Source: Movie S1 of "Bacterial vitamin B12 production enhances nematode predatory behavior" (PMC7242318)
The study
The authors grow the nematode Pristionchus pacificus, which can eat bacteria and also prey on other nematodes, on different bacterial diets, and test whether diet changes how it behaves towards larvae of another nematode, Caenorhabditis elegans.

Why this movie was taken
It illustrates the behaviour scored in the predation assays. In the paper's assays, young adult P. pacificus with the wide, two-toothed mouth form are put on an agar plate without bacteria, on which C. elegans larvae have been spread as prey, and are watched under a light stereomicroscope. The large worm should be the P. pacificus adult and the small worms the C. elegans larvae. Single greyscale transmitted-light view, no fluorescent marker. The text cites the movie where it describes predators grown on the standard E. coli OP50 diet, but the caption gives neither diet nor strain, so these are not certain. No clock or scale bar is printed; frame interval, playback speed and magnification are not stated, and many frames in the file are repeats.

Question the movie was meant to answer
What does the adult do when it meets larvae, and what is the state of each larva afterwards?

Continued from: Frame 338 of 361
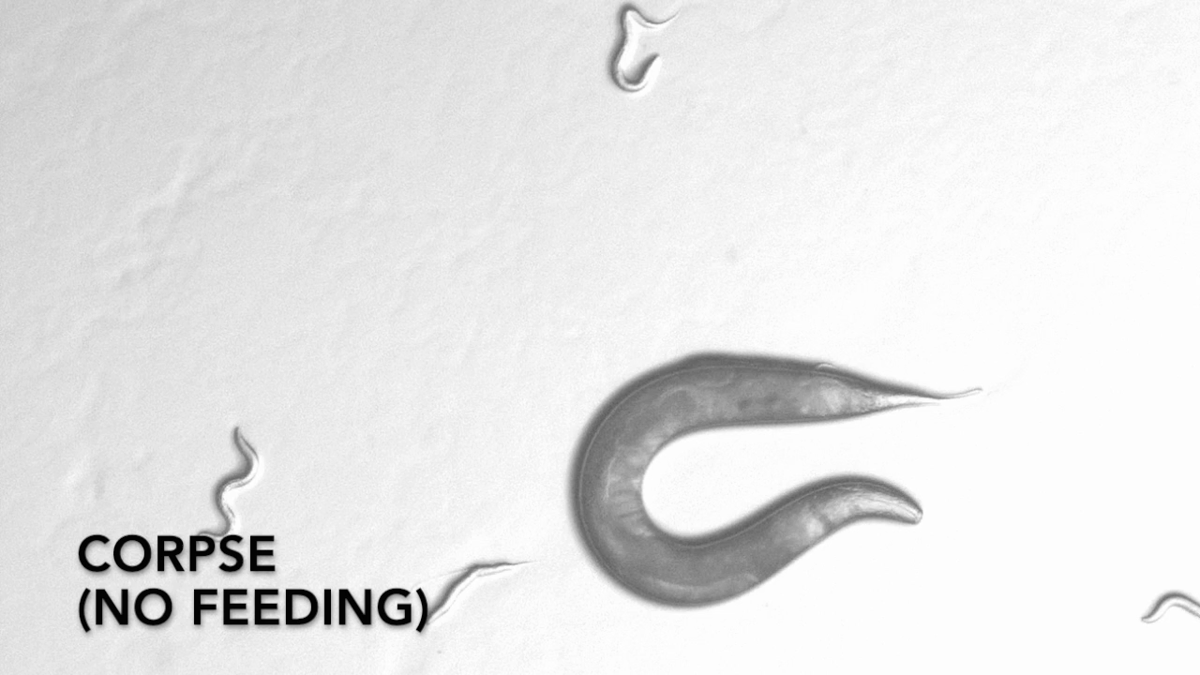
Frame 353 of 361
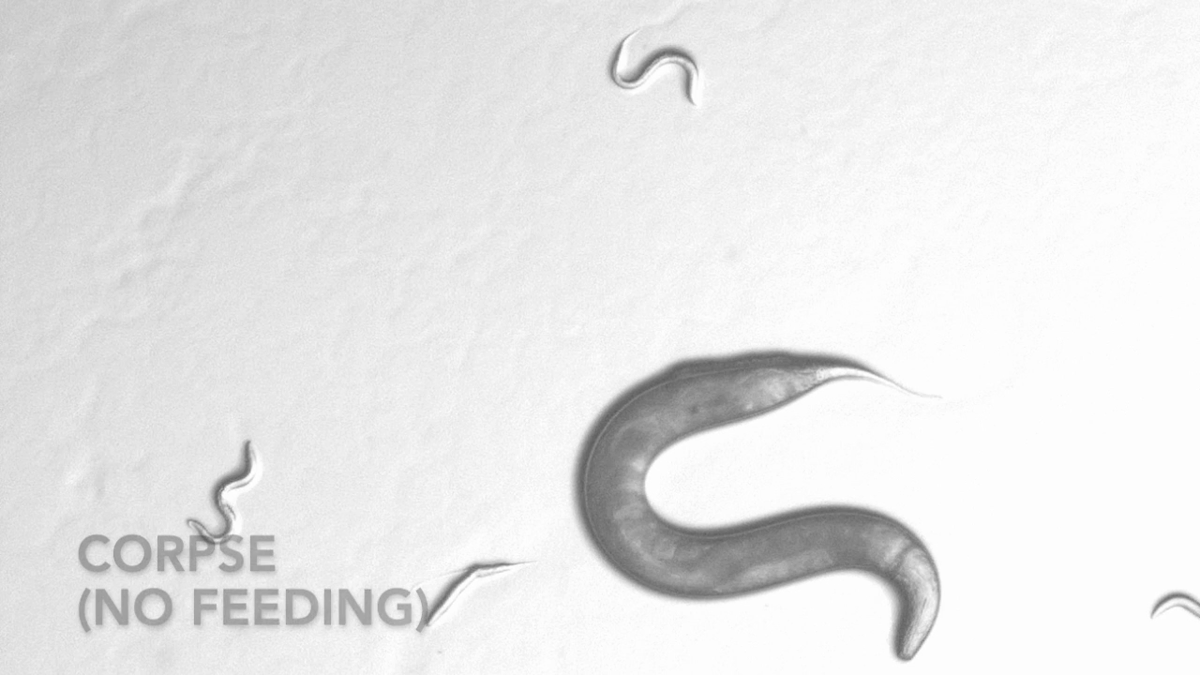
The predator has finished with this prey and resumes forward crawling instead of returning to feed. Its head swings out of the curl beside the tail into a bend the opposite way, while its pharynx–intestine boundary advances by roughly three-quarters of a pharynx length and the tail is drawn along behind. The deep trunk bend stays nearly fixed on the agar as the body slides through it. This fits the end of the turn: body-wall muscle on the other side of the neck is probably contracting to start the next crawling wave, with the locomotor suppression seen during biting now lifted. The advance comes in two steps separated by repeated frames, so speed cannot be judged.

The corpse keeps the same place and sharp kink, apart from a barely detectable straightening at its head end. Over the same interval, one larva uncurls into a wave and another reshapes its bends, so real time has passed and the bitten larva lacks comparable movement. That strengthens the score of death, although a wound or leakage remains unresolved. The authors' label is fading, with no feeding seen.

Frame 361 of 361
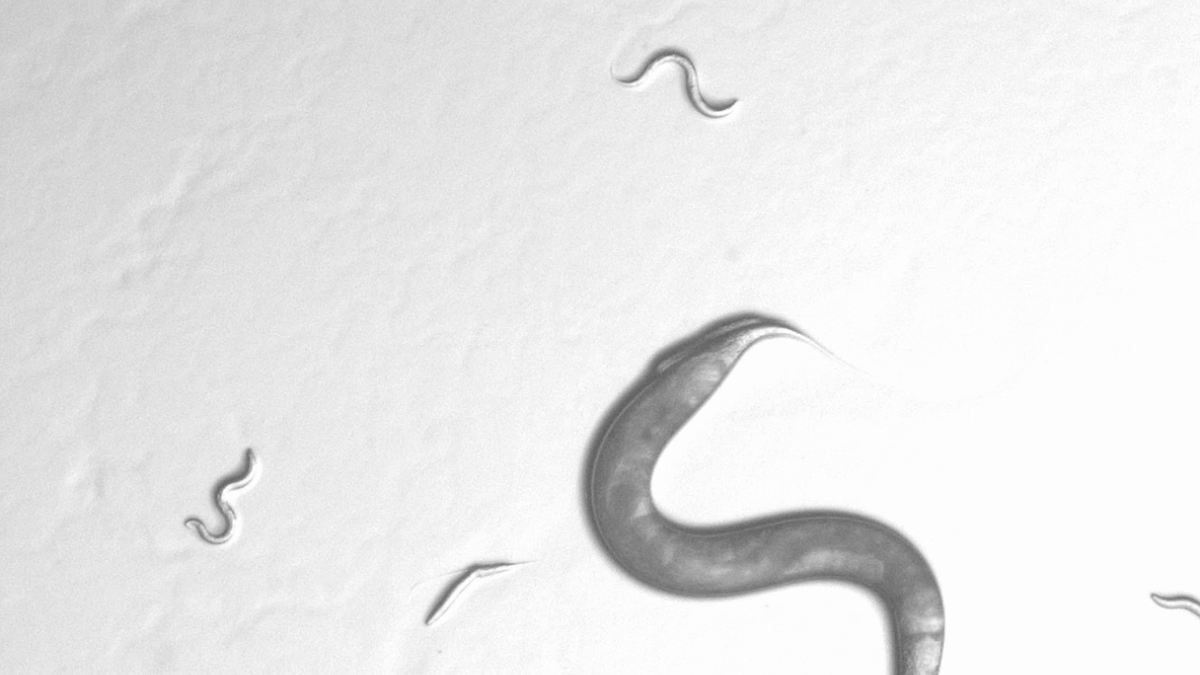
The predator leaves the bite site for good, crawling forward with no return to the corpse. Against the agar, its pharynx–intestine boundary advances by roughly three-quarters of a pharynx length, carrying the head out of view, and the tail is drawn in behind. The trunk again slides through bends that stay nearly fixed, so alternating body-wall contraction drives it on. The advance falls in a single step, so speed is unknown.

The corpse does not move or change its kink, while one larva redraws its wave and another uncurls a hook. Stillness across real time supports death, though not its mechanism. It is left in one piece, with no feeding seen.

A slender outline now hugs the adult's tail base, slipping tailward along the body as the adult advances. It is probably the larva seen lifting one end from this flank earlier, still pressed against the adult away from its mouth and apparently not attacked, although a cuticle fold or water film is possible.

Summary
The predator finds prey by crawling and touching it with its nose; from other work, nose contact can start tooth movement (PMC12867699), which is coordinated with pharyngeal pumping (PMC5677172). The movie has no clock, and almost every image is held for about six frames, so times are frame numbers. The adult crawls toward a living larva (frames 1–32), touches its tail end at frame 44 and slides its nose to mid-body by frame 56. It then nearly stops crawling, its mouth held against the larva (frames 62–200). The authors label this "BITE" at frame 72 and "SUCCESSFUL BITE" at frame 176. The larva bends vigorously until about frame 104, then quiets, probably because piercing cost it internal pressure or damaged nerve and muscle. The adult jerks the larva sideways at frame 200 and by frame 206 its mouth is off the kinked bite site; the larva then lies along its head. The authors score "CORPSE (NO FEEDING)" by frame 266. The adult backs away with the larva trailing passively (frames 278–320), releases it, makes a deep turn (frame 338) and crawls off (frames 353–361). The corpse lies kinked and almost still while other larvae move.

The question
The movie answers the question partly, and through one encounter only. On meeting a larva nose-first, the adult stops crawling, bites at length, wrenches the prey, then leaves without eating. Contact and the pause are seen at frames 44–200, release from the mouth at 206, and the departure at frames 278–361. The bitten larva ends as a kinked, shortened body in one piece, with only a faint head flex after release (frame 332); the authors score it as a killed, unfed corpse (frame 266). Its near-stillness beside moving larvae supports death, but piercing, leakage, tooth strokes and pumping are unresolved, so the cause is inferred. The larvae not seen bitten keep bending. One adult of uncertain diet cannot show how diet changes these outcomes.

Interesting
1. The bitten larva keeps bending long after contact, then quiets before the head jerk that precedes release (frames 72–206). Death may come from gradual pressure loss or repeated strikes rather than one disabling bite. The sequence is fairly certain, the cause is not. High-speed imaging of teeth and pharynx, with muscle calcium and a leakage dye in the larva, would test this.

2. The corpse has a sharp kink, probably at the bite site, and spans only about two-thirds of its length before contact, with most of the loss on the tail side (frames 38, 338–361). Lost pressure, muscle contraction or a hidden fold could explain this; an untouched larva measured the same way changed far less. Electron microscopy, or a larva with labelled cuticle and muscle, could show the wound and where the length went.

3. A slender worm, probably a larva, lies against the adult's flank and lifts and lowers one end there without being attacked, while the same adult bites a larva met by its nose (frames 14–56, 290–320, 356–361). Biting may need nose contact. I am fairly confident it is a separate worm, less so that it is the same one throughout. Touching single larvae to the nose, trunk or tail and counting bites would test this.

